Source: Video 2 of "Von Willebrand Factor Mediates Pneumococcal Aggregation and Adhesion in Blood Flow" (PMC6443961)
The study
The authors examine whether pneumococci interact with von Willebrand factor, a blood glycoprotein involved in clotting, using bacterial binding assays, cultured human endothelial cells with and without flow, and zebrafish larvae with bacteria injected into the bloodstream.

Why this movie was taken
It is one of three recordings of the same region of one larva. Live transgenic larvae (flk1:mCherryCAAX) carry a membrane-targeted red fluorescent protein in endothelial cells, which line blood vessels. RFP-expressing serotype 35A pneumococci were injected into the heart chamber. This file is the endothelium channel (red); Video 3 is the merge, and Video 1 is presumably the bacterial channel. Because both labels are described as red fluorescent proteins, it is unsure how fully the channels are separated. Single panel, Leica SP8, apparently the 20x objective; stated rate 4 frames per min (about 15 s apart), 12 frames. A scale bar is drawn without a printed length. The body region is not labelled.

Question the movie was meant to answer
Where is the endothelial signal in this region, as a reference for locating injected bacteria, and does it change during the recording?

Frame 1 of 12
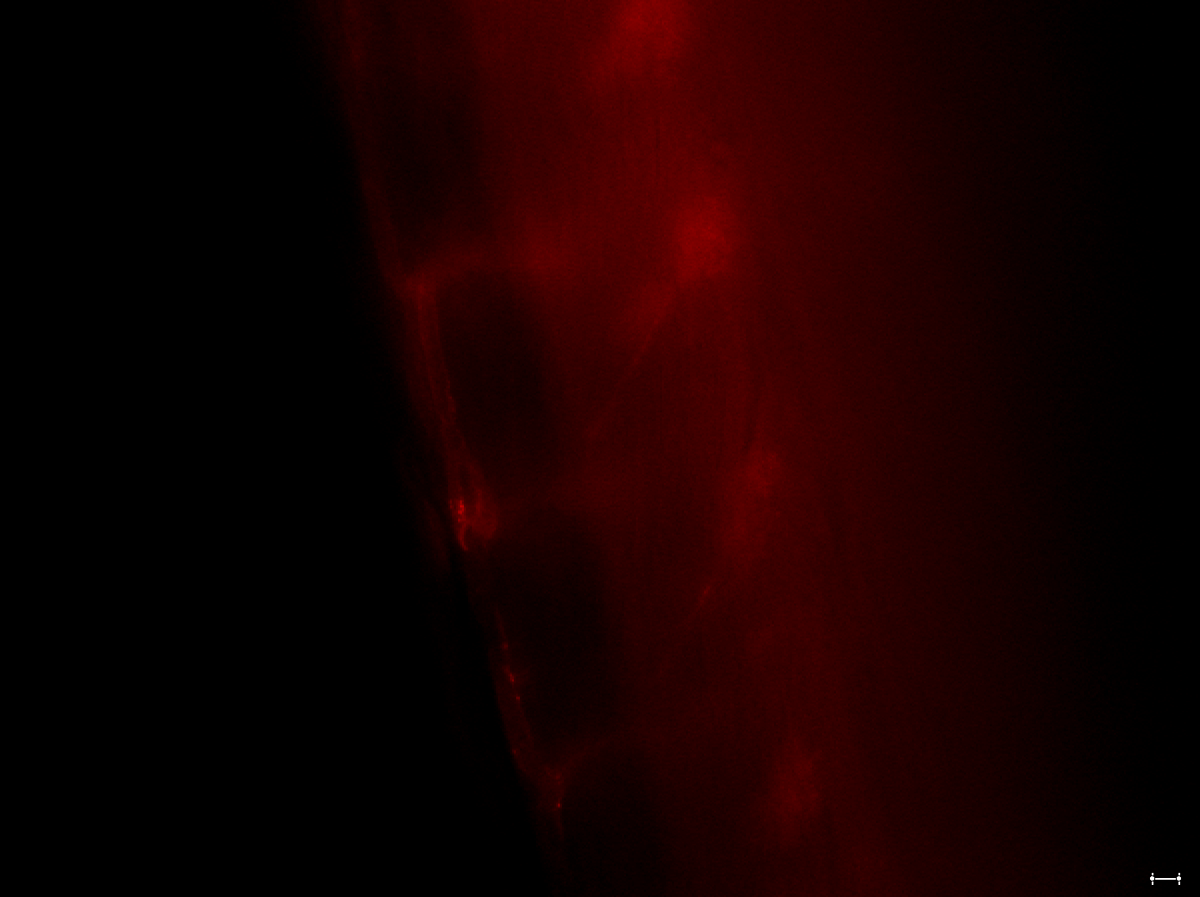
Endothelial cells form a closed tube network that carries blood through the larva, and here a CAAX-anchored mCherry driven by flk1 marks their membranes. A vessel cut along its length therefore shows two thin walls around a dim lumen. One such vessel runs along the body margin, with paired walls resolved in places, and fainter branches meet it at fairly regular intervals. That ladder-like layout suits trunk vasculature, probably the dorsal longitudinal anastomotic vessel joined by intersegmental vessels, with dark muscle segments between them, although the region is unlabelled. Two thin oblique lines and hazy patches lie deeper in the body, probably vessels or other tissue partly outside the focal plane.

Pneumococci injected into the heart would travel through these tubes. Mammalian endothelial cells store von Willebrand factor, which unfolds into strings under flow (PMC7494747), although its transcript was not found widely in the developing endothelium of zebrafish (PMC3462383). The experiment asks whether such material gives bacteria a hold on the vessel wall; this channel does not show von Willebrand factor itself.

At the start the marginal vessel looks continuous where it lies in focus. Bright puncta cluster at one junction and line the next stretch of wall, and a dim patch sits against the brightest of these wall puncta on its muscle side. The companion recordings are a transmitted-light view and a merge of that view with this same signal, so any RFP bacteria would have to appear here too. The puncta could be membrane folds, endothelial vesicles or bacteria; one frame cannot decide.

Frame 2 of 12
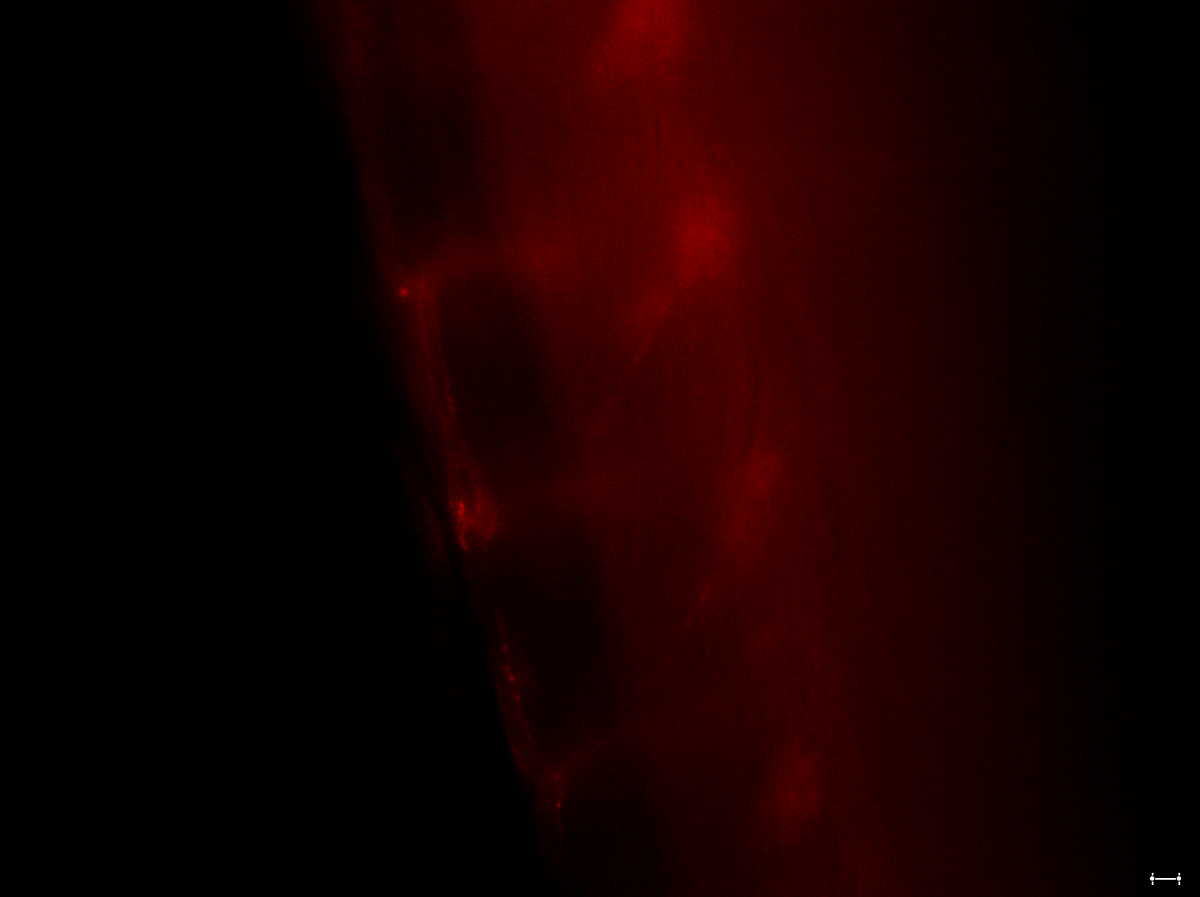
A small particle or membrane structure has appeared at the upper junction, where a side branch meets the marginal vessel. A compact bright spot, roughly 2 µm across if the muscle striations are taken as 1.9 µm (PMC3179478), now sits on the outer side of that junction, which had no such spot about 15 s earlier. Making and delivering new mCherry-CAAX would probably take far longer, so arrival or movement into focus is more likely. The companion transmitted-light view shows the cells inside the marginal vessel and side branches replaced over this interval while muscle barely changes, so blood is moving and could deliver it. One candidate is an RFP pneumococcus, or a small clump, which would share this channel with mCherry. A mobile endothelial vesicle or a labelled cell fragment would look similar. Its compact shape suggests it was slow or stopped while being scanned, but one frame cannot show adhesion.

The endothelial tube keeps its course and paired walls. Most puncta at the next junction and along the wall beyond hold their places, as does the dim patch beside the brightest wall punctum. That favours material fixed to or within the wall over particles moving freely in blood, without identifying it as bacterial or endothelial.

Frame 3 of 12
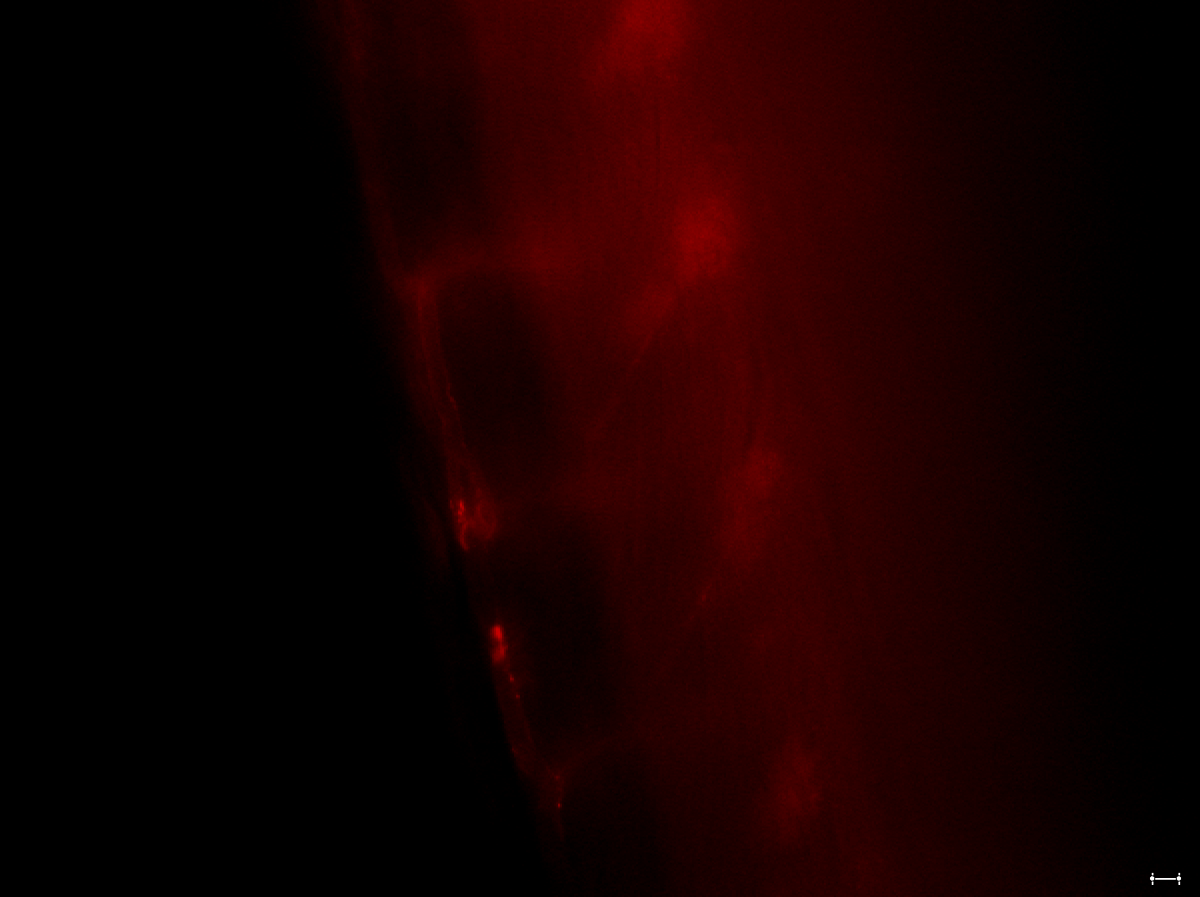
A larger fluorescent body has entered the marginal vessel or come into focus there, and the spot at the upper junction has gone. The new body is a two-lobed mass, about 11 by 4 µm by the muscle-striation scale, elongated along the vessel at the near end of the puncta-lined wall, where only faint wall signal and one punctum lay about 15 s earlier. It lies in the lumen, where the transmitted-light view shows blood cells passing. Nearby puncta and the membrane cluster at the middle junction stay put, so a general focus shift is unlikely, and new mCherry-CAAX would not build up this fast. Blood-borne delivery fits best, probably a clump of RFP pneumococci or a blood cell carrying several. A shed endothelial fragment remains possible.

The junction spot therefore stayed no more than about two frame intervals, which argues against firm adhesion there. It could have travelled downstream, but the difference in size and the sampling gap prevent linking the two. Whether the new mass is held at the wall or was caught in passing depends on whether it stays.

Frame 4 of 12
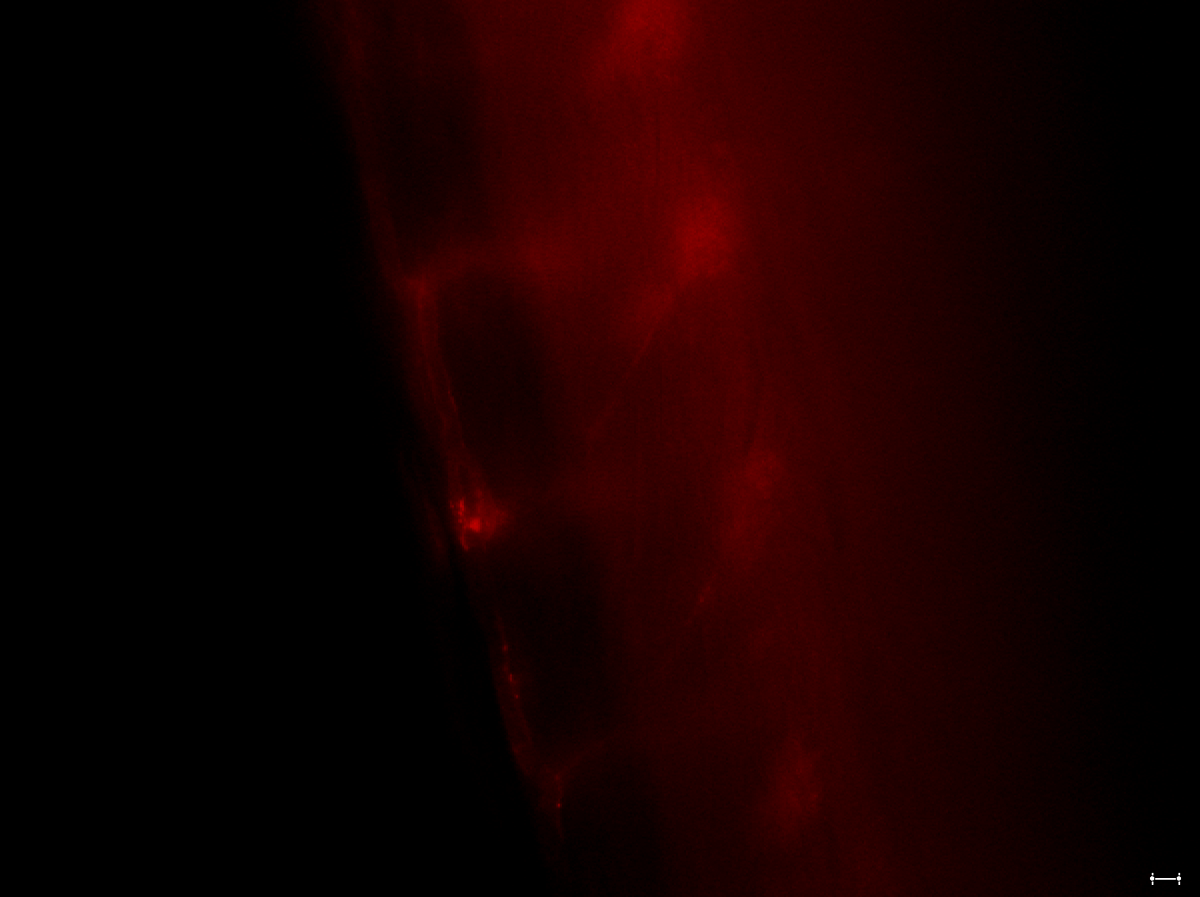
The two-lobed body did not stay on the vessel wall. It has left the near end of the puncta-lined stretch, where a thin wall and a few fixed puncta are visible again, so it was present for less than about 30 s. That argues for transit or a brief pause rather than firm attachment, and the endothelium beneath looks unaltered.

At the same time a compact bright body, about 5 µm across, has appeared at the middle junction, between the persistent puncta and the rounded membrane profile, where diffuse signal now spreads toward the side branch. It lies where the transmitted-light view shows some of the strongest blood-cell traffic. The mass may have moved there, or another may have arrived. A single body visiting the upper junction, the lower wall and then the middle junction would have had to reverse course, so separate blood-borne bodies seem likelier. Blood is moving throughout, but frames 15 s apart do not give its direction. RFP pneumococci, free or inside a blood cell, remain the probable source. The older junction puncta stay put, so the wall itself has barely shifted.

The dim patch beside the brightest lower-wall punctum has become weaker and narrower, drawn closer to the wall.

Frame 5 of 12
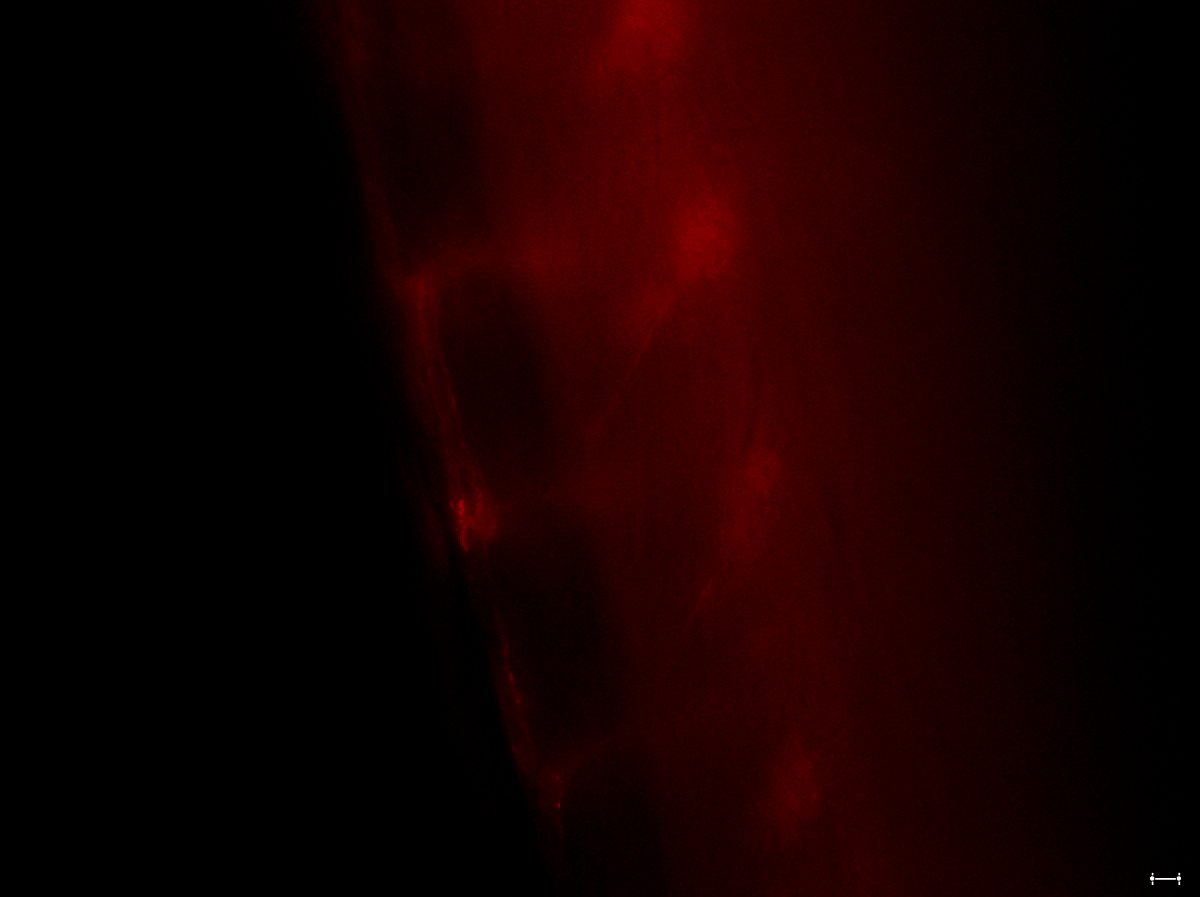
The bright body at the middle junction did not hold there either. It is gone about 15 s later, while the puncta and the short curved wall segment beside it remain. This is the third such body seen in only one frame, which fits cargo passing through or pausing briefly in the lumen better than bacteria firmly captured by the endothelium. Whether it was washed on, entered the side branch or left the focal plane cannot be told at this sampling.

The diffuse signal toward the side branch has drawn back to a dimmer, rounded profile with a clearer edge. This is probably endothelial membrane around the branch opening, seen without the body's added glare, though a rounded blood cell lodged there is possible.

Along the lower wall, the dim patch has slid about 6 µm, from the brightest punctum to the next one along, still on the muscle side. The next punctum has shifted slightly as it arrived and the uppermost has faded, while the puncta at the junction below are unchanged, so this is local movement rather than a focus change. The patch could be a crawling cell, a moving endothelial process or dim material outside the lumen. The tube keeps its course, with no visible gap or retraction.

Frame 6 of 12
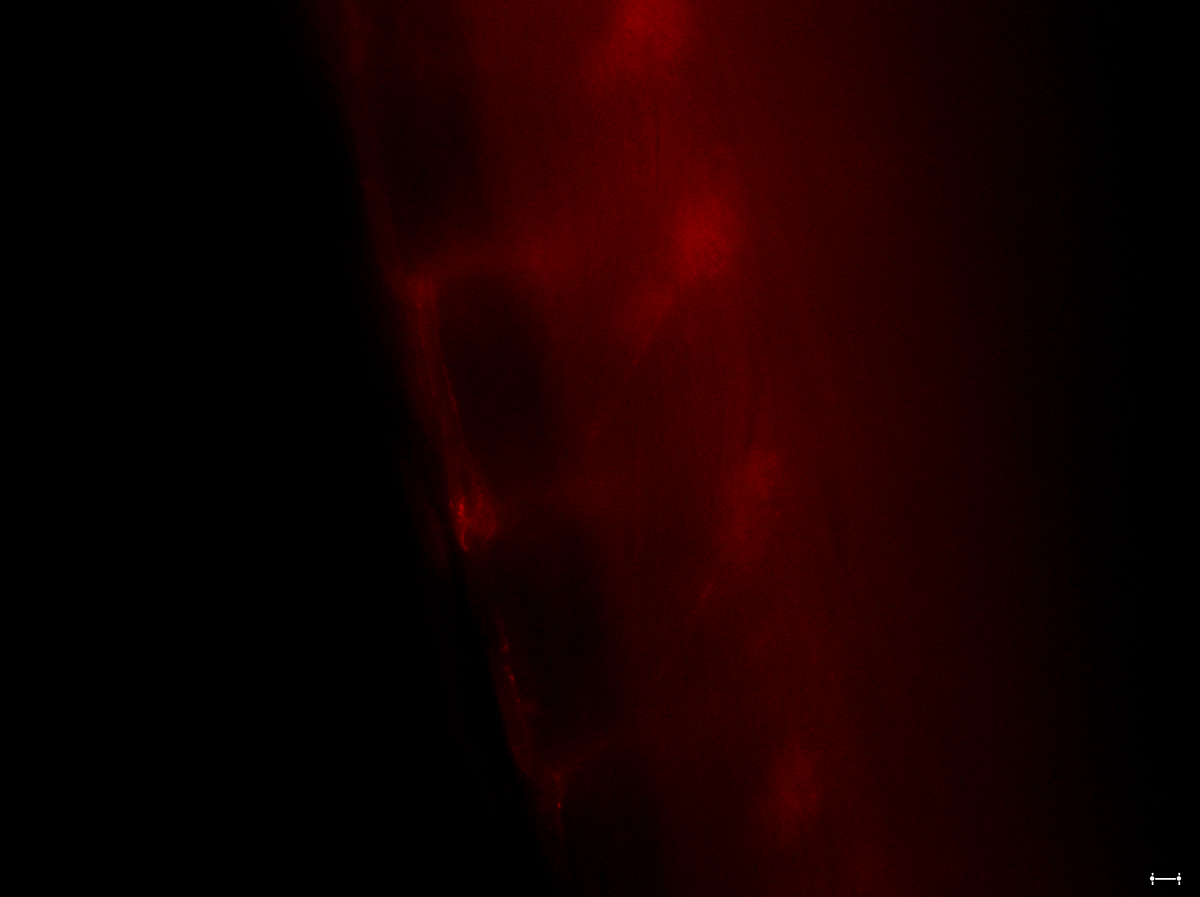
No new bright body appears in the marginal vessel over this interval, so the lumen looks free of large fluorescent cargo for a second frame running. Blood cells still change places in the transmitted-light view, so flow has not stopped; only the fluorescent cargo, if that is what the earlier bodies were, is intermittent. Anything passing between scans about 15 s apart would be missed.

The endothelium keeps its course and paired walls. The rounded profile at the middle junction stays beside the same puncta with little change in outline, which favours endothelial membrane around the branch opening, though a lodged cell would also stay put.

The dim patch on the muscle side of the lower wall is still moving. It has gone about 5 µm further, past the lowest main punctum, and stands out as a small blunt body beside the wall. A dim cell leaving the wall, or the tip of an endothelial process, would both look like this. The uppermost wall punctum has recovered, so its fading was brief. Persistence still cannot tell attached pneumococci from endothelial vesicles or membrane folds.

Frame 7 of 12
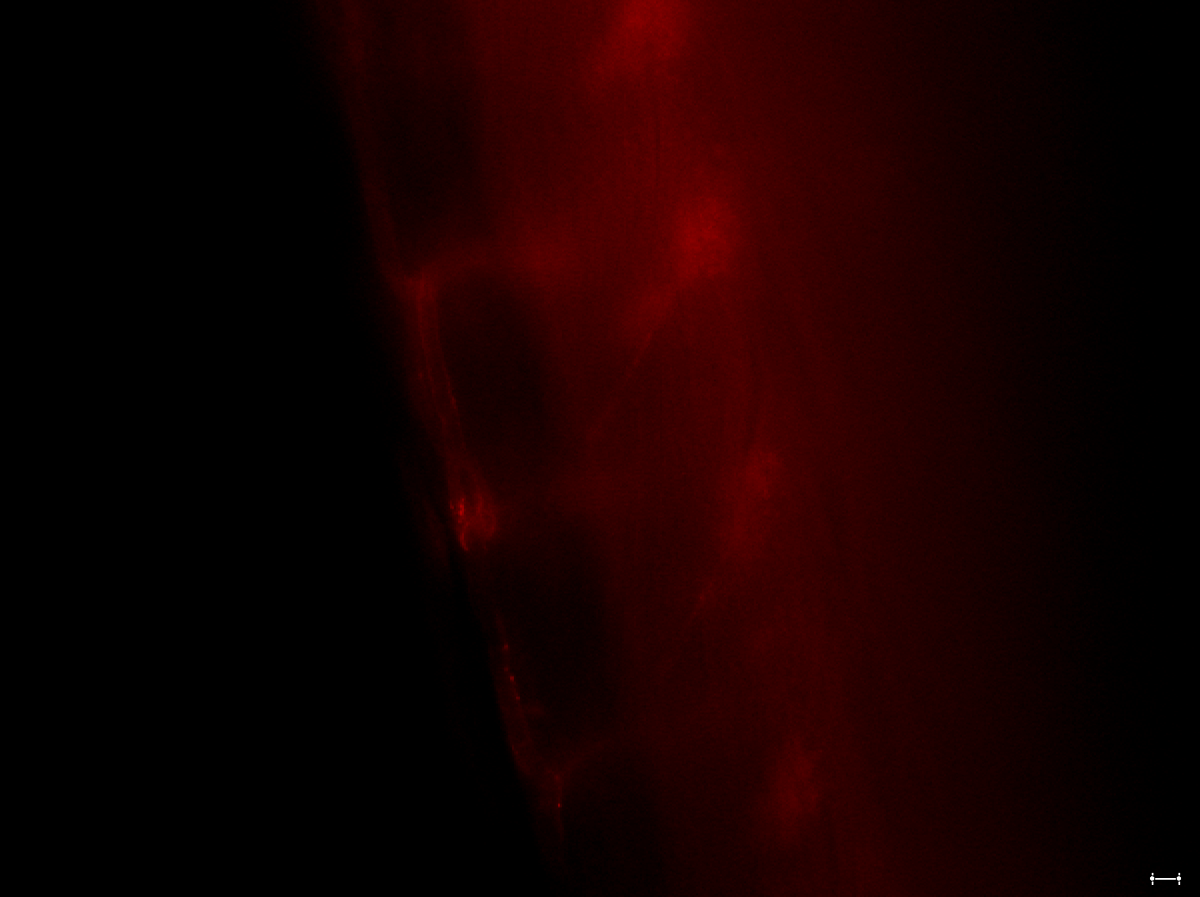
The vessel carries no large fluorescent body for a third frame running, and the endothelium is essentially unchanged. The earlier arrivals therefore left nothing comparably bright on the wall, which again points to passage or brief pauses, although single dim bacteria could escape notice.

The rounded profile at the middle junction shows fine curved edges, with a narrow dark gap separating them from the bright puncta. Those edges look continuous with the vessel wall above, which strengthens the reading of endothelial membrane around a branch opening. The main junction puncta keep their places, and neither the paired walls nor the deeper oblique lines change enough to suggest a shift of focus.

The dim patch beside the lower wall has moved about 2 µm further and now stands clear of the lowest main punctum, at about the same brightness. It is therefore a real moving structure on the tissue side of the vessel, slower than over the previous two intervals. A leukocyte outside the vessel or a mobile cell process would fit; a body riding in the blood would have been carried away.

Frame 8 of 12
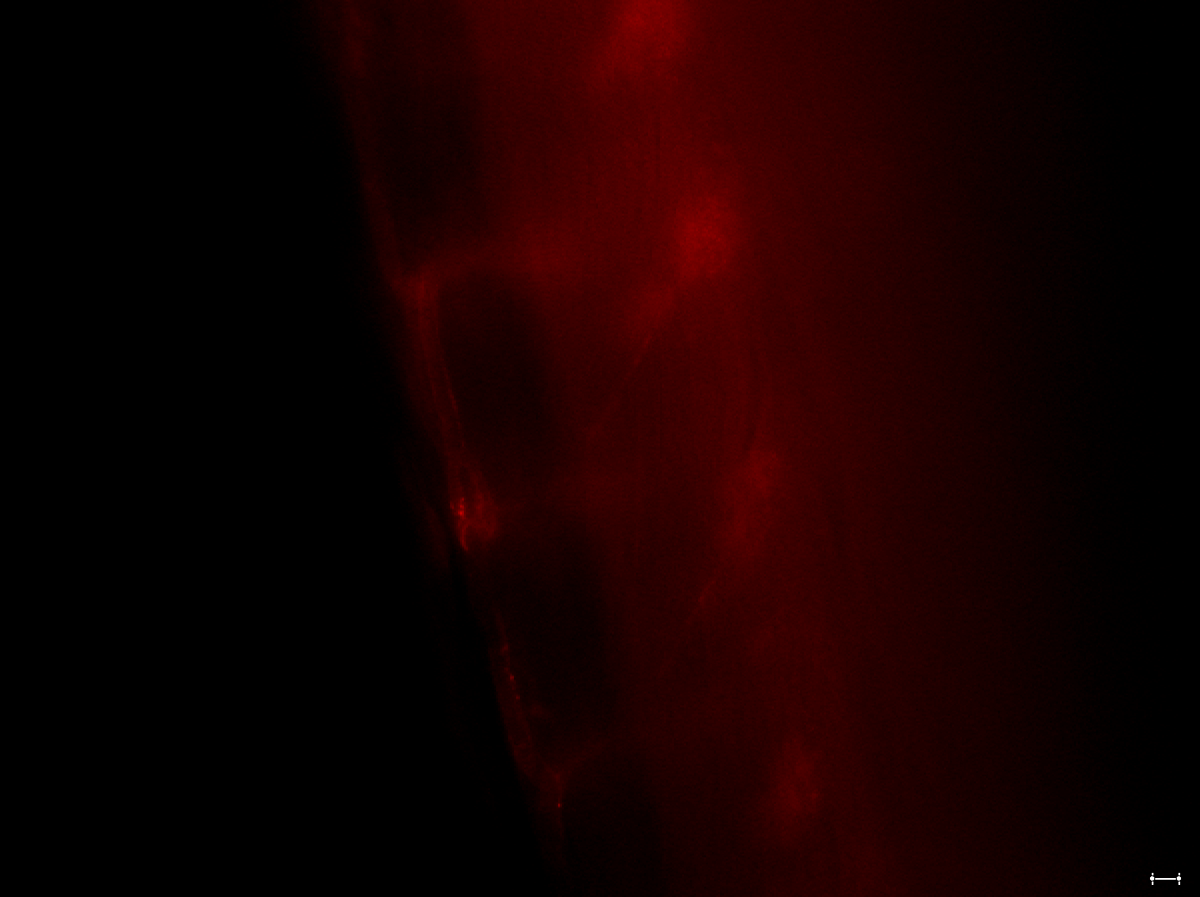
The endothelial tube holds its form, and no large fluorescent body is visible in the marginal vessel for a fourth frame running. The junction puncta keep their places and so does the short curved wall segment below them, now a cleaner arc. The small dark space bounded by membrane just above persists too, probably lumen where the branch opens. The two oblique lines deeper in the body stay as they have been since the first frame; their similar slant suggests a segmentally repeated structure, perhaps vessel walls or muscle-segment boundaries.

Along the lower wall, the uppermost main punctum is dimmer but the next two remain. The dim patch on the muscle side has edged a further 1 to 2 µm from the wall and looks broader, without losing brightness. It now lies where the transmitted-light view shows little blood-cell motion, which supports a place outside the lumen. That it continues the same way for a fourth interval argues against random focus flicker and favours a crawling cell or a process drawing away.

